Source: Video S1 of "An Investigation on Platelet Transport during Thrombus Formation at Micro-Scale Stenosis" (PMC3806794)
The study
The authors perfuse human blood through a microfluidic channel with a severe narrowing (micro-contraction, about 80% stenosis) and ask how local flow affects platelet transport and aggregation. Blood is hirudin-anticoagulated, with inhibitors blocking the platelet chemical amplification pathways.

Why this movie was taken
It accompanies flow-tracing experiments in a single-flow channel at Reynolds number 0.78. Fluorescent microparticles dispersed in whole blood trace the streamlines. The file's own caption is uninformative; the match rests on the text and the two-channel layout. Top panel: epi-fluorescence (FITC), showing tracer paths as bright streaks. Bottom panel: DIC of the same region, showing blood cells and any aggregate; it is blank in the last frame. The post rising from the lower wall is the micro-contraction, and blood passes through the gap above its tip. Whether platelets were also dyed here is not stated. The cross mark is unexplained; no clock, scale bar or flow arrow is visible in the first and last frames.

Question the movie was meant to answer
What do the flow streamlines around the contraction look like over the perfusion, and how do they relate to any platelet aggregation?

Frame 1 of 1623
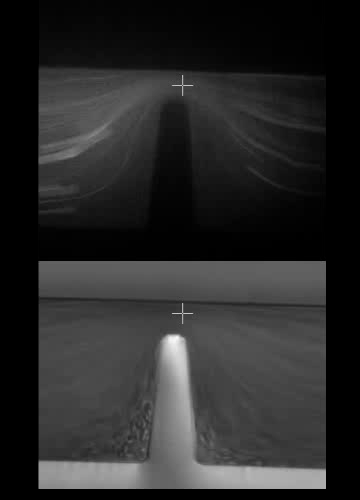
Human blood is being driven through a narrowing that mimics a severe stenosis: red cells, platelets and plasma must squeeze through the gap between the post's tip and the opposite wall. In other work, platelets crossing such a gap meet a steep rise and fall in shear; von Willebrand factor on a surface can unfold and catch them through GPIb, and tethers and integrin αIIbβ3 then hold them together, often just downstream where shear drops. Here hirudin blocks thrombin and inhibitors block the chemical amplification pathways, so any aggregation should depend mainly on flow and adhesion. The tracer particles test which paths could deliver platelets to the post.

The blood is already flowing. Tracers draw smooth, curved streaks that converge on the gap and fan out beyond it, nearly mirrored across the post with no closed vortex visible, as expected for laminar flow with little inertia. Cells in the main stream blur together, whereas individual cells, probably mostly red cells, are resolved in the corners at the post's base, more extensively on one side, so blood there is slow or nearly stagnant. I see no clear aggregate at the tip or along its flanks. A single frame cannot reveal flow direction, and platelets cannot be told apart here.

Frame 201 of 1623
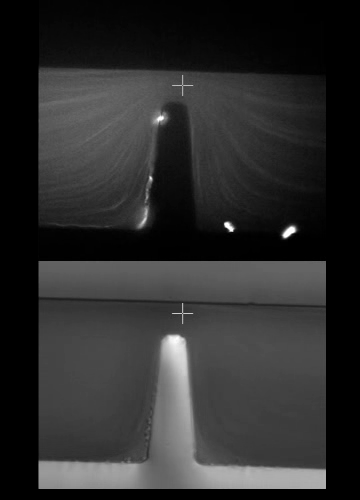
The blood now sweeps most of the corners beside the post, so the slow pockets I described were not fixed dead zones. The resolved cells on both sides largely disappear by about frame 101, leaving a thin row along the lower part of one flank. Tracer paths meanwhile reach deeper, bending along the floor and up or down the post's sides, still without a closed vortex. Probably the flow was still building and washed out or blurred the slow red cells. A pale band beside the flanks may be a cell-poor plasma layer, but that is a guess.

Near the walls, particles move slowly and therefore look brighter. Most bright bodies in the corners are gone by the next exposure, so they are passing material. One on the floor beyond the post stays in place from about 181, so the channel wall can already hold tracer or a clump. The latest is a beaded line up one flank with a spot just below the tip. That could be creeping or newly stuck tracer, clumps, or, if dyed, platelets; one appearance cannot show lasting adhesion. DIC shows no matching aggregate near the tip.

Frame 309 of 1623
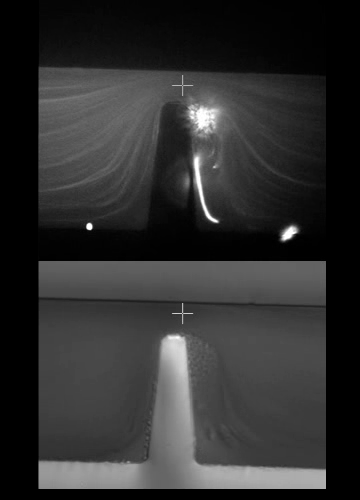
Blood is now building an aggregate on one shoulder of the post, just below the tip. A faint granular fringe appears by frame 237, becomes a distinct cap by 255, and bulges to about the post's width by 309, with its outline advancing more slowly after 273. It is probably made of platelets, as in other stenosis experiments with amplification blocked, where discoid platelets join through GPIb–von Willebrand factor, tethers and αIIbβ3 as shear falls beyond the gap; in a similar device stable aggregates formed only past the narrowing [PMC8655735].

Slow material shows which side this is. A bright source sits at the tip's opposite edge at 256, at its near edge at 265 and inside the new aggregate by 274. If this is one particle, near-wall blood moves over the tip toward the aggregate, which puts the aggregate downstream. From about 300 the embedded source flares in a single step, perhaps because more tracer arrived and the packed cells scatter its light; the flare does not measure growth. Another source lodges on the flank beneath, just past halfway down, from 274. The earlier spot on the opposite flank is gone by 219, so it was not lasting adhesion.

The aggregate also reshapes the flow: tracer paths swing around it, breaking the earlier symmetry, while slow cells reappear near the base beneath it. A sheltered low-shear pocket probably forms there; short, curved tracer tracks enter it, but no closed vortex is evident.

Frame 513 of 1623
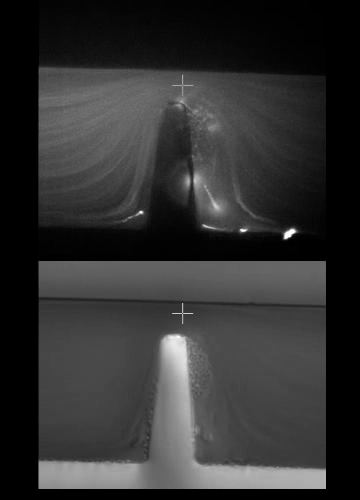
The aggregate creeps down the flank away from the gap, abruptly loses part of itself, then regrows. The embedded bright source works as an internal marker, moving steadily from just below the tip to about a third of the way down the post by frame 445 while the granular mass extends downward and still reaches the shoulder. The source lodged on the same flank below does not move, so the mass was probably sliding or deforming under drag while new platelets joined near the tip. This favours reversible adhesion, as expected when GPIb bonds and tethers carry the load without chemical amplification, and supports this being the downstream side.

Between 460 and about 465 the mass loses roughly two fifths of its area from its outer side. By 460 the remaining bright source lies at that outer margin, and it disappears in the same step. The granules left behind stay crisp, so focus does not explain it. Part of the outer mass probably broke away with its trapped tracer, though no departing fragment is visible and compaction could contribute. The remnant broadens again from 493 and is close to its earlier area by 513, though still thin near the tip.

Tracer paths still bend around it, and short or hooked tracks show slow flow beneath, without a clear closed vortex. On the opposite flank, the row of slow or adherent cells builds no comparable mass.

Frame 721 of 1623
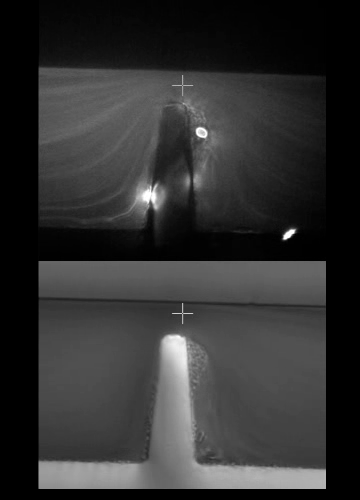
The aggregate keeps turning over rather than growing steadily. It stays slim until about frame 544, then broadens by about half within one step by 548 and stays bulky at 582. At 617 it looks faint and streaky, and by about 640 it has lost roughly a third of its area. The cells on the opposite flank stay crisp at 617, so focus is not the cause; the mass was probably loose and moving as it was imaged. By 652 it is a distinct cap again, and to 721 it keeps its length along the flank but stays slim. Probably platelets keep joining near the tip while drag loosens and strips those held by reversible bonds, although no fragment is seen leaving.

A new bright source, probably trapped tracer, appears on the shoulder by about 630 and creeps down into the cap, repeating the earlier drift. A second source lodges on the opposite flank by 652 and stays fixed, so the aggregate itself is probably sliding or deforming.

Below the aggregate, cell clumps appear and rearrange near the base. A strongly curled tracer track at 686 hints at slow recirculation in this sheltered pocket, but one brief track does not establish a lasting vortex.

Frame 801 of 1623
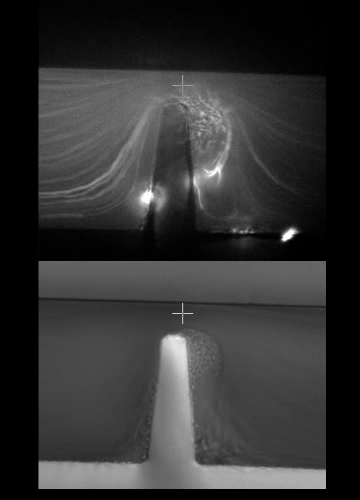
The aggregate has entered a faster growth phase. It stays a modest cap through frame 766, climbs onto the edge of the tip by 774, then rounds out into a dome wider than the post's tip by 801, gaining more than half its area in about 35 frames. Its crest now stands slightly above the tip, so it intrudes into the gap, while its lower end stays about where it was. Growth that begins at the crest fits platelets joining near the tip faster than drag strips them. Its granular interior also brightens, perhaps through scattered tracer light, so DIC is the safer measure of size.

The bright source that was sliding through the cap reaches about a third of the way down the post by 766 and is gone by 774, without any loss of aggregate at that step. Losing a source therefore does not by itself mean that a piece broke away.

Tracer paths now curl around the dome's outer edge and hook inward beneath it at 761, 774 and 801, while others curve along the floor and lower flank. Slow recirculation in this sheltered pocket is more plausible, though no closed loop is resolved. It could return platelets to the aggregate's underside, but that is a guess.

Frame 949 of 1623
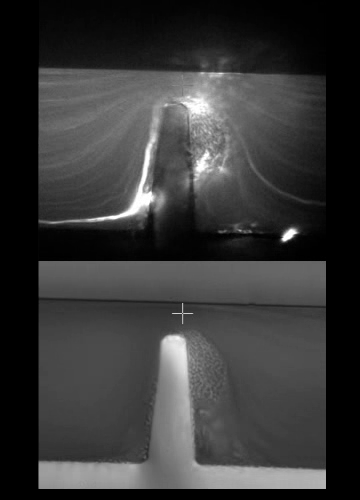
The aggregate swells outward, then is drawn down the post's flank. From frame 801 it gains about two thirds in area to a peak near 905, bulging to about two and a half times the tip's width. By 949 its outer bulge has pulled in while its granular foot reaches mid-flank, so the net gain is mostly downward and its crest stays only slightly above the tip. Fast flow through the gap probably limits upward growth, with drag pushing loosely bonded platelets into the shelter below as others join near the tip.

Bright sources, probably trapped tracer, show that drag. One lies in the upper mass at 850, reaches its lower part by about 913 and stays there, still bright but breaking up, at 949. Another appears at the crest about 870 and travels down the outer part to mid-flank by about 940, roughly three times faster than earlier sources nearer the post, so the outer layers probably slide over the inner ones. A third settles on the tip's downstream edge by 889 and has crept onto the shoulder by 949.

At 949 an intense tracer track runs along the floor and up the opposite flank, dimming toward the tip as expected if the particle speeds up there. Such near-wall paths could deliver platelets to the aggregate's root.

The pocket beneath fills with crowded cells around 900 and then thins, and short tracks still show slow flow; no closed loop appears.

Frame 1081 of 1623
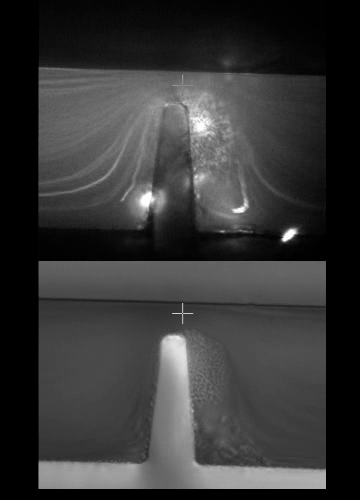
The aggregate has reached a rough balance between gain and loss: its width waxes and wanes, narrowing around frames 1015–1059 and broadening again by 1081, with little net growth and a crest still only just above the tip. Its interior keeps creeping away from the gap. The upper bright source, probably trapped tracer, sinks from the shoulder into the upper mass, while the lower one edges down and shrinks. A source on the opposite flank stays put, so the drift belongs to the aggregate.

Beneath the mass, tracers trace most of a loop: a broad U at 971, nested arcs at 1037 and a sharp hook with a faint arc toward the post at 1081. This strengthens the case for a slow recirculating eddy, probably driven by blood shearing past the pocket, though no track closes completely. Clumped cells keep rearranging there in DIC, so the eddy may hold cells and carry some platelets to the aggregate's root.

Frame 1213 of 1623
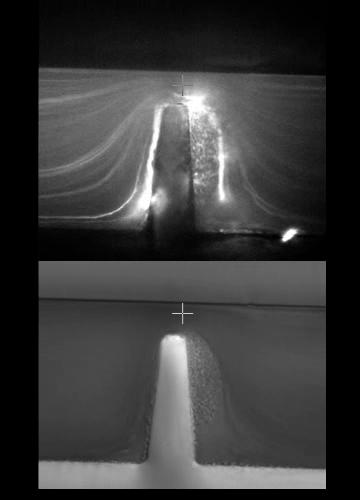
The aggregate is being drawn into a slimmer, longer wedge, and the sheltered pocket beneath it has emptied. Its upper outer edge pulls inward from about frame 1147 while its granular foot extends farther down the flank by 1213. The upper bright source creeps steadily from the upper mass to the aggregate's lower end, just past halfway down the post, by 1210. Probably tracer trapped near the tip, it has now passed through almost the full length of the mass, so the aggregate is probably still sliding and deforming under drag, with some possible platelet loss; no fragment is seen leaving.

The clumped cells are still packed against the flank in the early 1180s and are gone by 1191, an abrupt clearing, while cells on the opposite flank stay resolved, arguing against focus alone. A slimmer aggregate probably offers less shelter, so flow sweeps the slow cells out or blurs them. Curved tracks and a bright streak beside the post suggest the eddy persisted until about 1147; later evidence is weaker.

At 1213, an intense track follows the floor, opposite flank, tip and aggregate surface. If one particle made it, near-wall blood can carry platelets directly along the growing edge. A smaller source lodged on the opposite flank from about 1110 is gone by 1177.

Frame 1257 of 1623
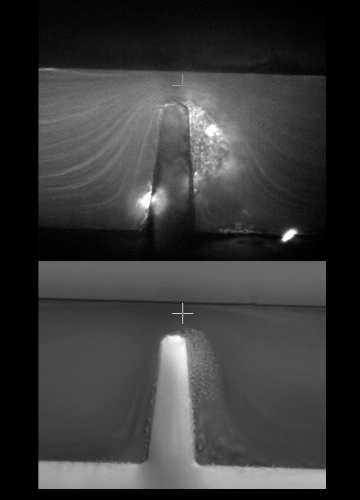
The aggregate has stopped stretching and become a shorter cap, losing about a fifth of its length along the flank between frames 1220 and 1250 while its crest stays just above the tip. A source, probably trapped tracer, slides off the tip's edge onto the shoulder by about 1235 and into the upper mass by 1257 while the opposite-flank source stays fixed, so the upper platelets probably still slide under drag. With the foot receding as the top moves down, loss or compaction at the lower end is likely; no departing piece is visible.

Cells refill the pocket from 1228 and form clumps by 1242, perhaps because the blunter cap shelters it better, though some could be shed platelets. At 1228 a tracer track descends outside the mass and hooks back toward the post; an arc from floor to base follows at 1235, then a spot in the corner at 1242. One particle carried in and slowed would explain this sequence, strengthening the case for return flow and for this being the downstream side, though the loop never closes.

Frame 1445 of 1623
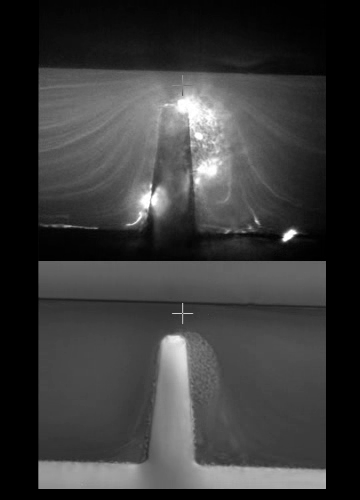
The aggregate is holding its size while its contents are carried through it. Its outline flexes, but the crest stays just above the tip and the granular cap ends this interval near its starting length. Inside, bright sources, probably trapped tracer, keep moving away from the gap: one creeps from the upper mass at about 1318 to the lower end by 1445, where a cluster now lies, and another, arriving at the outer shoulder about 1369, slides down the outer part roughly three times faster. The outer layers therefore probably shear over the inner ones. A new source lodges on the upstream part of the post's tip by about 1276 and creeps across it toward the aggregate by 1351; soon afterwards one source sits on the shoulder and one stays on the tip. The tip can thus capture and pass on material where platelets would also join, and the creep runs in the direction inferred for the flow. The spreading glow there need not mean growth.

Beneath the cap, tracers repeatedly draw hooks from 1288 to 1445, including nested U-shaped tracks at 1414, one reaching the aggregate's root. This strongly supports a persistent eddy, though its loop stays open. The clumped cells there dwindle by 1382 although the cap stays blunt and the hooks continue, so my earlier link between a slimmer aggregate and an emptied pocket looks too simple. On the opposite flank, tracks again follow floor and post toward the tip.

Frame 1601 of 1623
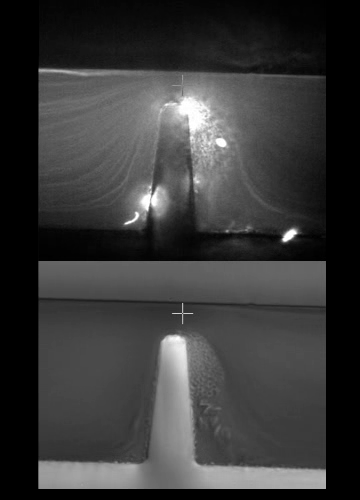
The aggregate still holds its overall size while its platelets are probably carried through it. The source inside the cap, probably trapped tracer, creeps from mid-mass to the lower end between frames 1445 and 1549 and is gone by 1575, while the opposite-flank source stays put. Platelets probably join near the tip, slide under drag and detach below, balancing gain with loss; no departing piece is seen. The cap tapers at 1549, then broadens again by 1601. A compact source now sits at its outer edge, perhaps newly captured, but one appearance cannot show adhesion.

Beneath, tracers still hook toward the post through 1523, with one track there running toward the post's lower flank, so the eddy persists. Slow cells are scarce from 1497 to 1549, then elongated clumps appear just under the aggregate by 1575 and remain at 1601. They could be stacked or edge-on red cells, perhaps held in slow return flow; shed platelets are possible. Near-wall tracks on the opposite flank again lead toward the tip, keeping a delivery route open.

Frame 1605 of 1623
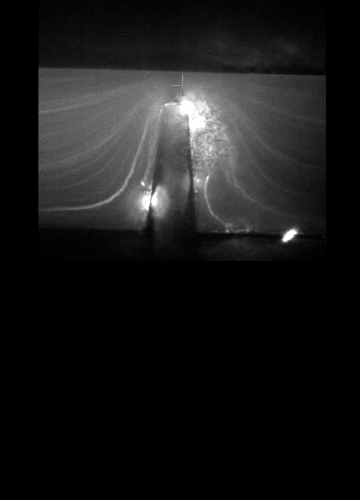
The aggregate keeps its size and place while the blood beneath it clears. In the last DIC view, at frame 1602, the granular cap still runs from just above the tip to about mid-flank, but the elongated clumps under it are gone. They were therefore probably loose cells in slow flow rather than platelets firmly joined to the root. The compact source at the aggregate's outer edge has also vanished, so it was probably passing tracer, not a lasting capture. The opposite-flank source stays lodged.

Beneath the cap, a tracer draws an arc between the floor and the aggregate's root, consistent with the eddy persisting though its loop is still open. On the other side, a strong track sweeps from near the floor up toward the tip, the likely platelet delivery route.

DIC is blank at 1605 because that recording ends. Fluorescence still shows the aggregate, but its tracks exactly repeat those of 1602: it is the same exposure, so this frame adds no later evidence of stability.

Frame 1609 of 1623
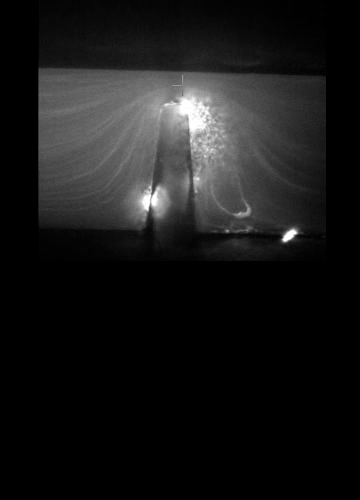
The blood sheltered beneath the aggregate is turning back on itself: one tracer draws a deep U, with one arm reaching up toward the aggregate's outer edge and the other toward its root. This is among the clearest signs of the eddy so far. The track is brightest at its outer bend, so the particle probably lingered there as it reversed, and blood moves faster along the arms. The top of the loop is still unresolved and one exposure cannot give the direction of circulation, but such a path could return platelets or shed material from the outer edge to the root.

The aggregate keeps its extent from the tip to about mid-flank in this new fluorescence exposure, and the sources on its shoulder and on the opposite flank stay lodged. A small spot just above the opposite-flank source is gone, so it did not adhere lastingly.

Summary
Blood squeezed through the gap builds a probable platelet aggregate on the post's downstream side, and the aggregate reshapes the flow that feeds it. At frame 1 the tracer paths are nearly mirrored and no clear aggregate is visible; slow cells in the corners largely clear by about 101. A granular fringe appears just below the tip by 237 and bulges by 309. It slides down the flank, abruptly loses about two fifths of its area near 465, regrows by 513, broadens by 548 and thins again by about 640. From 774 it climbs over the tip's edge and swells to a peak near 905, then is drawn into a wedge by 949. From about 1081 it fluctuates in length and width without net growth, ending shorter than its longest extent near 1213, with its crest just above the tip. Embedded bright sources, probably trapped tracer, repeatedly cross or leave the tip and creep away from the gap; one can be followed from the tip at about 900 to the aggregate's lower end by 1210. With amplification blocked, reversible GPIb–von Willebrand factor bonds and tethers probably let platelets join near the tip, slide under drag and detach below, although the movie shows no molecules and no departing fragment. Beneath the aggregate, a sheltered pocket of slow, returning blood develops. DIC ends after 1602; the last new fluorescence exposure is at 1609.

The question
The movie answers it partly. The streamlines start smooth and nearly symmetric, converging on the gap and fanning out beyond it (frame 1). Once the aggregate forms, they bend around it (309, 513), and tracers beneath it draw hooks and U-shaped paths (971–1081, 1414, 1445), most completely at 1609. A slow eddy is therefore strongly supported, though no loop fully closes. On the opposite flank, paths follow floor and post toward the tip (949, 1213, 1602), a plausible delivery route. The hooks become clear after the aggregate appears, so they probably result partly from it. No flow arrow is given, but sources that move over the tip toward the aggregate (256–274, 889–955, 1276–1360) point to the aggregate lying downstream. Platelet identity and actual platelet delivery are not shown.

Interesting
1. The aggregate may treadmill, with platelets joining at the tip, sliding down and leaving below. Sources drift in many episodes while sources lodged on the opposite flank and on the flank below stay fixed, so I am confident of the motion but only moderately sure of the turnover. Sparse or two-colour pulse labelling of platelets would test it; αIIbβ3 or GPIb blockade would show which bonds permit sliding.

2. The aggregate may flow like a viscous layer. Sources near the post descend about 15–25% of its height per 100 frames, while two near the outer edge descend about 70–80%. I am fairly sure of the difference, though few sources were followed. Tracking many embedded particles at different depths and flow rates would show whether outer platelets slide over inner ones.

3. The aggregate may create a trap that returns cells or shed platelets to its root. I am fairly confident of return flow but unsure of its effect, since clumped cells come and go, sometimes within one exposure, while the aggregate keeps its size. Labelled platelets tracked at high speed, compared with flow past an inert, aggregate-shaped bump, would separate cause from effect.

4. The crest stops just above the tip after 801, perhaps because shear in the gap strips what joins there. I am moderately sure. Changing flow rate and gap height separately should shift that limit.

